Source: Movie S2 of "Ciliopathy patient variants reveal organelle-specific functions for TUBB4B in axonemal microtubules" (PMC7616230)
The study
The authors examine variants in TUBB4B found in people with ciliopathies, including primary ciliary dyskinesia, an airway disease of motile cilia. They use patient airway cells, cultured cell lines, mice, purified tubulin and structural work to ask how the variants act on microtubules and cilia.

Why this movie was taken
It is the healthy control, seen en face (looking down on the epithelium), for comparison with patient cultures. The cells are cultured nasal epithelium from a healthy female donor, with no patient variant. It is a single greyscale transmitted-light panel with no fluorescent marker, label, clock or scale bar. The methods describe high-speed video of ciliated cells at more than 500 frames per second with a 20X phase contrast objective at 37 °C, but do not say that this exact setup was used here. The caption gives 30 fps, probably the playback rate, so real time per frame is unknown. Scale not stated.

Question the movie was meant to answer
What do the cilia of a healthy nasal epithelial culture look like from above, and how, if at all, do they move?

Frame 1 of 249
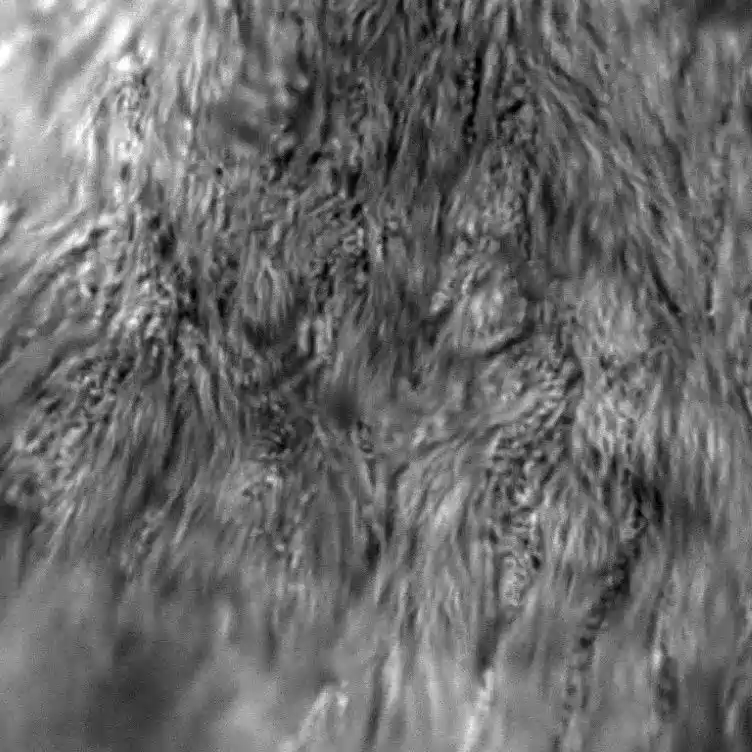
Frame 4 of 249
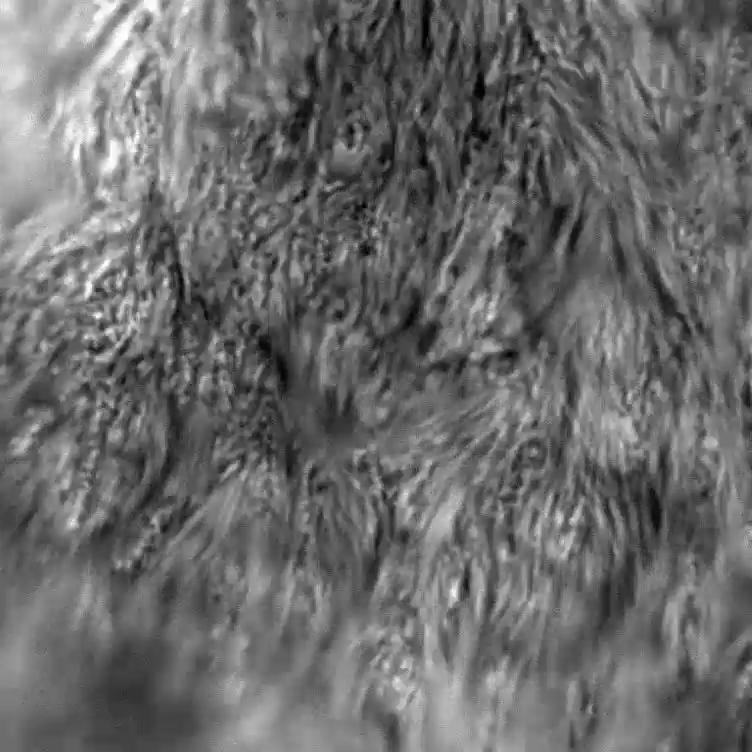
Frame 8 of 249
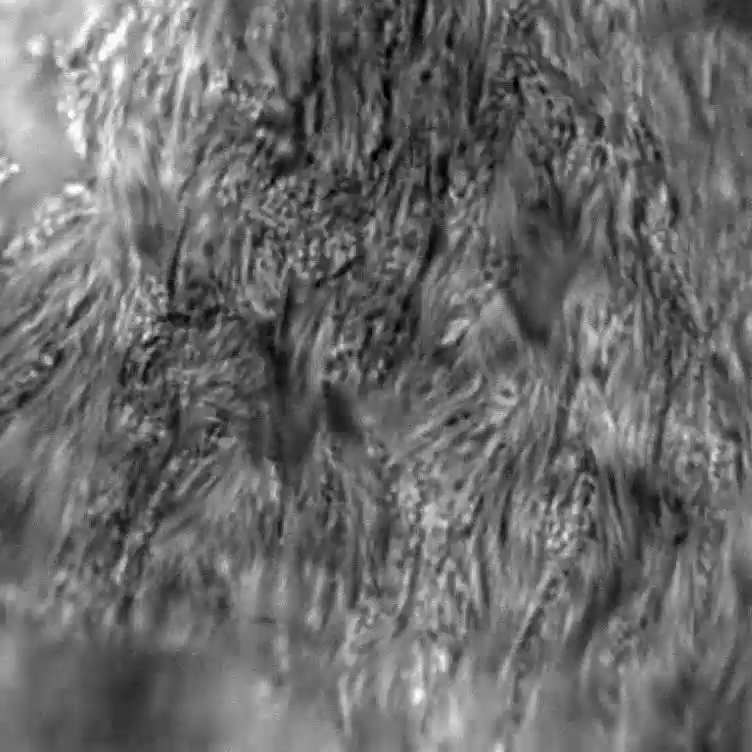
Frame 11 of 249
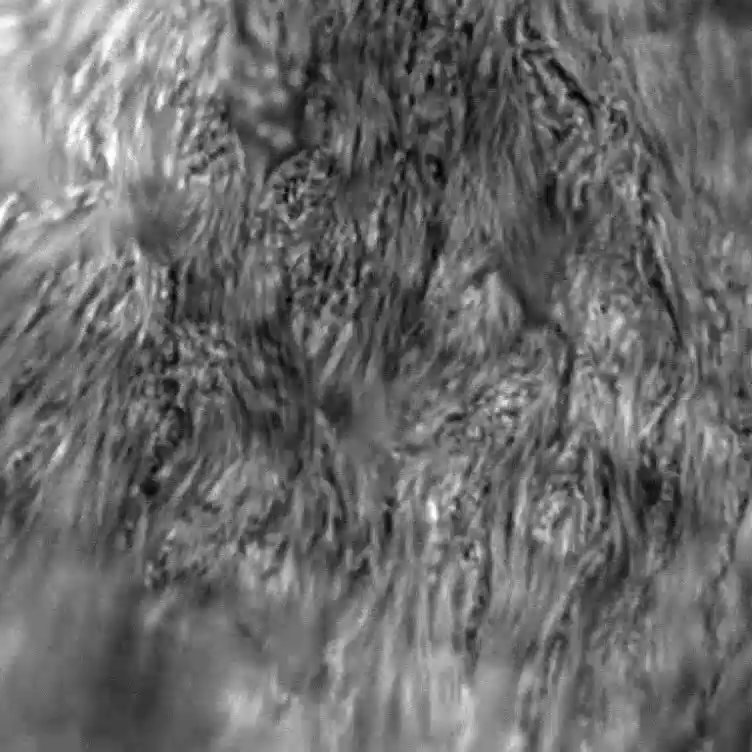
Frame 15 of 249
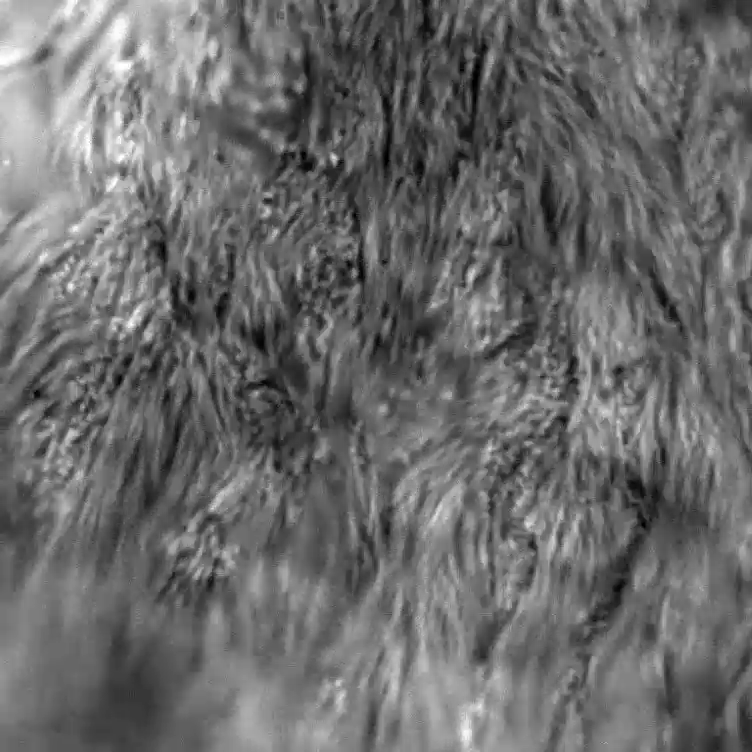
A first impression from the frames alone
Grain once per beat in most tufts but twice per beat at the left upper edge may encode stroke geometry. If grain means shafts near end-on, a cilium swinging back and forth through upright should turn grainy twice per cycle. One whose recovery stroke stays low and sideways should do so once. The kymograph shows essentially one narrow grainy column per roughly 14 frames, whereas the notes found grain about every seven frames at the left upper edge. Airway cilia are known to beat asymmetrically, so the single grainy interval may mark one stroke and offer a way to separate power from recovery in an en-face movie. The upper-edge cilia may instead beat more symmetrically, be tilted differently, or overlap with an out-of-phase neighbour.

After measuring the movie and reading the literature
Cilia look grainy once per beat, at turnaround
In one movie of healthy nasal cilia seen from above, nearly every patch looks grainy about once per beat, as the motion turns round; the spots that seem grainy twice are brief and mostly fit neighbouring cilia beating out of step, so they do not reveal a different stroke.

No focal stack exists, so whether grainy texture really means upright shafts cannot be tested here. No second healthy en-face movie was available either. What follows is seen in one movie of one donor.

A healthy nasal epithelium viewed from above alternates between streaks and grain. The first reader thought most tufts turn grainy once per beat but the left upper edge twice, and that this might reveal stroke geometry.

The once-per-beat rhythm is real. It dominates clearly in 45 of 48 tiles, and twice-per-beat power exceeds it in none. Its period, 13.9 frames, matches that of brightness.

The contrast at the edge is not stable. Over the movie the edge resembles the rest of the field. Its box average doubles only in the first half, while individual places there do not, because they are out of step. One tuft lower on the flank doubles more convincingly, with 27 peaks, and is visible by eye at frames 113, about 120 and 127. It barely doubles in frames 1-125, and doubling appears as its left and right sides move out of phase. Few boxes double in both halves. Part of the link between doubling and lost synchrony is built into the measure, and in mid-movie single locations in this tuft do double, so mixed phases are favoured, not proven.

The flow test that the reader proposed did not give the predicted answer. If grain marked the fastest upright passage, it should coincide with fastest motion. Instead along-shaft motion is passing through zero, from up to down in the image, in 46 of 48 tiles; the mirrored control gives 16 of 48. The tracker recovered known shifts, but it explains only about a third of frame-to-frame change and is biased upward. Block matching agrees in two of three tufts and fails in the flank tuft. Both exceptional tiles lie at or beside that tuft, where grain is close to fastest motion, as a swing through vertical would predict. That remains open at about one in four.

I infer, without proof, that shafts mostly lie to one side of the viewing axis and stand most upright, or curl, at one turnaround. Grain alone therefore does not separate power from recovery stroke. In the side-view control, upright posture is mainly once per cycle in 9 of 11 segments, in keeping with the known asymmetric stroke. The patient en-face movie is too sparse to test this.

The source paper plots beat frequency in Fig. 1W; Fig. S2 shows fixed cells. I found nothing on texture or stroke phase there. Overall this is an ordinary consequence of asymmetric beating and imperfect local synchrony.

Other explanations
First reader's geometry (swing through upright gives two grains; low recovery gives one): about 0.25 for the flank tuft, 0.05 for the edge. For: in the flank tuft twice-beat grain is in phase with speed squared (-0.14 rad, R 0.87), grain comes near fastest motion there, and it is the site of both exceptional tiles. Against: doubling comes and goes at one place; elsewhere grain sits at reversal, not mid-sweep. The same 2f test is weak over the field: R 0.42 where P2/P1 >1, 0.12 where <0.3.
Slow change of tilt or focus: about 0.2 for the flank tuft. 30 px of drift could carry a tuft through vertical; needs a focal stack.
Compression: under 0.03. Sharper frames recur every 30 frames, not 7 or 14.
Drift alone: under 0.05. Raw and corrected frames agree.

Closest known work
Nearest: PMC6197291 (opened, passages), single isolated mouse tracheal cilia tracked in 3D: the tip is higher in the effective stroke than in the recovery stroke. Same: an asymmetric sweep predicts one upright posture per cycle. Left as new: only that en-face grain is timed to a reversal in one human nasal movie.
PMC3555703 (opened, passages): planar strokes in rat ependyma; cites earlier work that human respiratory cilia beat in one plane without a sideways recovery, which weakens that part of the reader's reasoning.
PMC9940908 (opened, passages): local synchrony and metachronal waves in zebrafish nose; same, neighbours differ in phase; differs, no grain or harmonics in the passages read.
PMC8471803 (opened, passages): clinical review of ciliary video; stroke durations and beat patterns, no texture in the passage found.
PMC4518617, PMC3562218 (not opened; search openings only): quantify ciliary motion from video.

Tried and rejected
Second-harmonic phase against speed squared as a field-wide discriminator: coherence 0.33-0.37 against a null of 0.26, phases scattered. Streak direction over the cycle in the flank tuft: changes by about 14 degrees, cannot tell opposite lean. Fine sub-patches: no clean two-tuft split. Along-shaft raw kymographs: too aliased to follow shafts. The edge as a stable twice-per-beat site: rejected. The last plot in a check failed after its numbers printed. Stroke-speed asymmetry: skew only 0.14, not used to name the power stroke.

